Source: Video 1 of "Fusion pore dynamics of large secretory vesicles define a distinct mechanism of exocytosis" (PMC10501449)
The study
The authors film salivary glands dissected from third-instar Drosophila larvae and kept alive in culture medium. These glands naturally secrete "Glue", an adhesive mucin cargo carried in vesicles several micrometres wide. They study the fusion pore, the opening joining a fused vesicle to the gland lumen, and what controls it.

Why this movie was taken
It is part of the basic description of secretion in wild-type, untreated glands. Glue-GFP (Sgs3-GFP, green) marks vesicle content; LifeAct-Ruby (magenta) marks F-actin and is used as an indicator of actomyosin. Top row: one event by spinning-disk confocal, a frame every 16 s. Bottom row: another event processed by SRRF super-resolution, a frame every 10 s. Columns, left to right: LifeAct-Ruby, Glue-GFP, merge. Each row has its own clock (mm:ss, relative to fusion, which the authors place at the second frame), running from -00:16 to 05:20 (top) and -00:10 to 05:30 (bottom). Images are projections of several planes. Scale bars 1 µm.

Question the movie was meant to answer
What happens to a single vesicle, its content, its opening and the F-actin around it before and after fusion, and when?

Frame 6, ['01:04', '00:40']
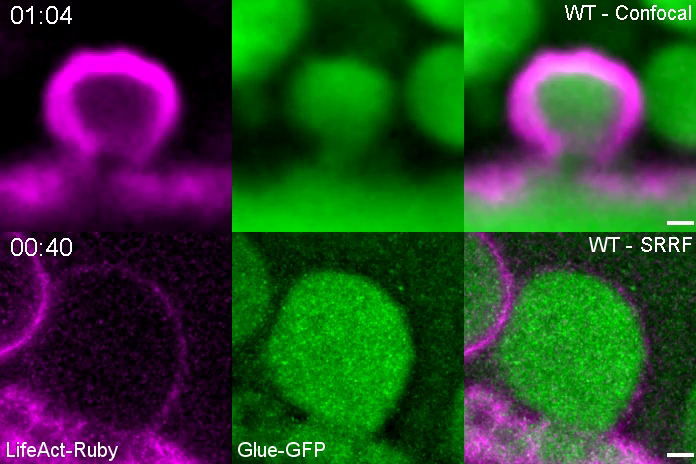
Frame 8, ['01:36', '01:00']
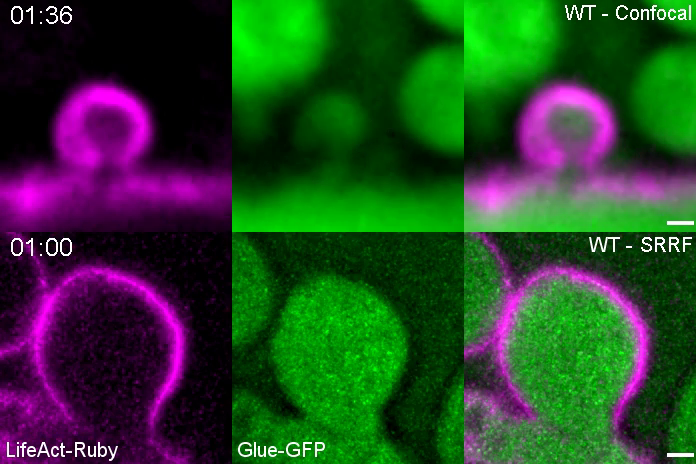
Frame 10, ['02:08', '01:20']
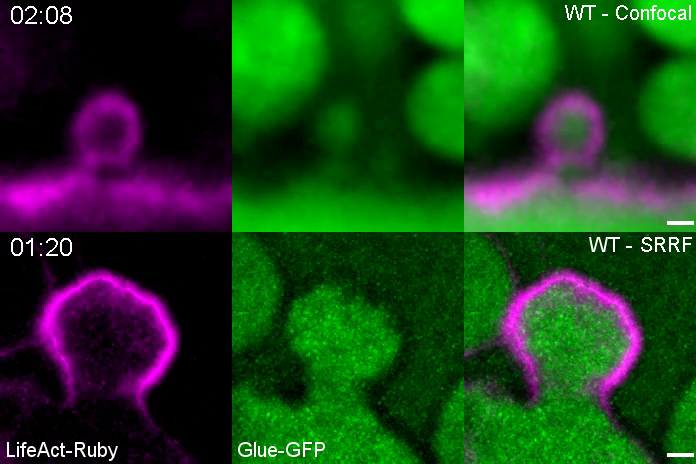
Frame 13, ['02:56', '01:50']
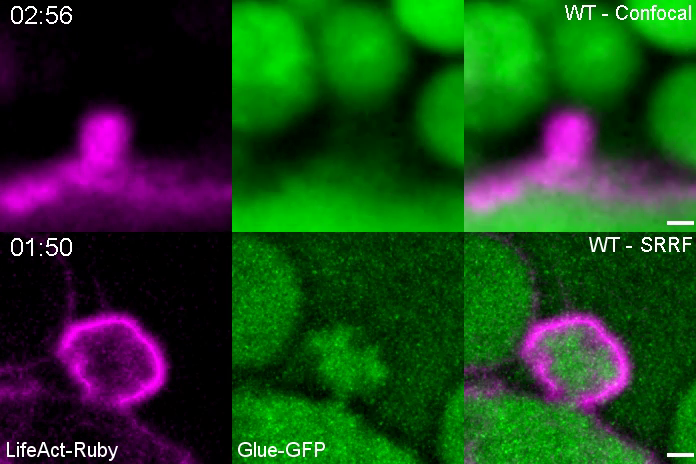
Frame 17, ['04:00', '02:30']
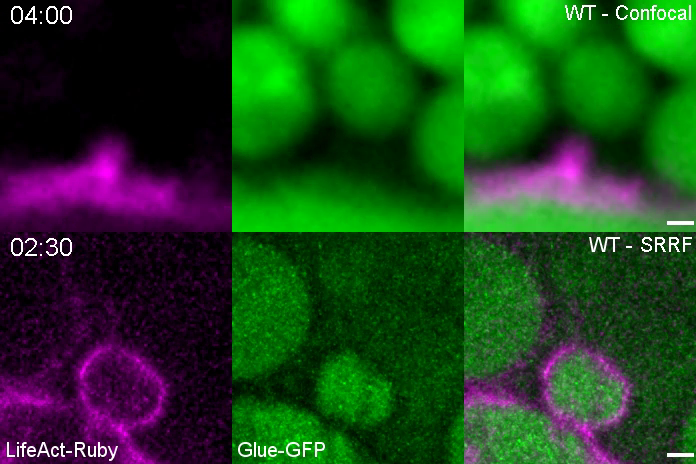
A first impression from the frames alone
The wide pore narrows proportionally far more than the vesicle body. Frames: the SRRF neck goes from about 2.5 µm at 01:10 to a barely resolved thread at 01:50, while the F-actin shell shrinks only from about 5 to 4 µm. The coat's arms converge at the base and the body stays a separate rounded compartment. In the confocal event the gap peaks near 1.7 µm at 00:48 and then closes to an F-actin stalk. Established: a wide pore on a large vesicle often leads to full collapse into the plasma membrane. Inference: a local constricting activity or curvature-stabilised neck, as well as global contraction, probably prevents collapse and keeps vesicle membrane out of the apical surface.

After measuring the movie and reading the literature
Vesicle mouth sometimes narrows faster than the body
In 2 of the 3 normal glue-vesicle emptying events measured, the opening narrows much more in proportion than the vesicle does, but the third event shows little of this, and the paper already reports the narrowing itself.

A glue vesicle fused with the gland surface opens a wide mouth, then squeezes out its contents under a contracting actomyosin coat. The reader claimed the mouth narrows far more, in proportion, than the body, in both filmed events. It does so clearly in 2 of 3 wild-type events measured.

The exception is the confocal event the reader cited as a repeat. Its neck-to-body ratio is 0.44, 0.37, 0.36, 0.40, 0.51, 0.59 over frames 5-10, and F-actin spacing agrees. Up to frame 7 the neck falls 40% and the body 26%; afterwards the neck probably meets the resolution floor. Blurring the SRRF event to similar sharpness still leaves a fall from 0.50 to 0.28, so blur is not an easy excuse.

In the SRRF event, from 01:10 to 01:50, the cargo-filled neck goes from about 2.5-2.9 to 0.5-0.65 µm, the F-actin shell from 4.96 to 3.55 µm and the cargo body from 4.46 to 2.32 µm. F-actin arm spacing gives a weaker mismatch (0.60 to 0.45 over frames 9-11). In Video 5 the authors' pore marks fall 66% in one 16 s step while cargo and shell fall about 20%, then level off. In one full-collapse event the base widens from about 2.0 to 2.9 µm as the body disappears.

The cause is inferred. Coat contraction is most likely: published myosin inhibition leaves mouths wide, and neither LifeAct at the neck nor myosin in one event is concentrated at the rim. A thin local ring is not excluded. MIM stays at the site, but its demonstrated role is expansion and stabilisation.

The last step, that narrowing prevents collapse, is not supported. With myosin blocked, mouths stay wide and vesicles mostly stall instead of collapsing; the authors credit stabilisation.

The source paper already plots the narrowing for twelve pores, shows this event, and names both mechanisms. What remains new is a neck-to-body ratio in three events, one of which disagrees. A possible pause after closure in a single event would need 3D membrane imaging and a lumen dye.

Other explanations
1. Dedicated ring or curvature machinery at the neck, alone or as a major contributor: about 20%. For: disproportion in 2 of 3 events; MIM-Emerald stays at the site. Against: no LifeAct or myosin enrichment at the rim in the events measured; little disproportion in the confocal event; MIM is shown to expand and stabilise. Untested: a thin ring below resolution.
2. Neck tilting or sliding out of the projected planes: about 10%. For: single projections; F-actin arms show a weaker mismatch than Glue-GFP. Against: both arms converge in plane; pores were chosen aligned with the imaging plane; FIB-SEM mean pore 1.3 to 0.6 µm in other vesicles. No z-stack is available to settle it.
3. Proportional contraction of the whole vesicle with no special neck behaviour: about 10% overall. It fits most of the confocal event, not the SRRF event.
4. Glue thinning or display scaling: under 5%. Neighbour vesicle is roughly steady, about 113-128 grey levels in frames 9-14; native and blurred profiles agree.

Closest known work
Nearest: PMC10501449 (source; opened, not every passage read): same pores, same constriction, same proposed causes. Left as new: only the neck-to-body ratio, and that its fall is clear in 2 of 3 events.
PMC10038153 (opened, keyword passages): area and circularity of crumpling glue vesicles, Swip-1 and zip RNAi; no neck width in those passages.
PMC4686765 (opened, keyword passages): same gland, actin recruitment, Arp2/3; concludes membrane integrates; no neck series in those passages.
PMC4359923 (opened, keyword passages): lung lamellar bodies, coat contraction; mentions preventing premature pore closure and cites an actin ring on Weibel-Palade bodies.
PMC5013665 (abstract opening only): actin-dependent merging of small omega profiles; opposite outcome.
Kamalesh et al. 2021 did not appear in the search and was not read.

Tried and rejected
First neck scan by single-line minimum locked on noise. Native-resolution F-actin trough on SRRF frames also locked on noise (0.5-0.9 µm at frames 8-11) and the blurred version reads inside the body at frames 12-13. Shell widths for frames 7 and 15-18 caught neighbouring cortex. Row-wise confocal gaps in low rows picked apical cortex. In Video 3, frame 7 threshold failed and frame 3 base rows are erratic; only frames 4-6 were used. My earlier suggestion that blur could hide the effect in the confocal event is weakened by a check.

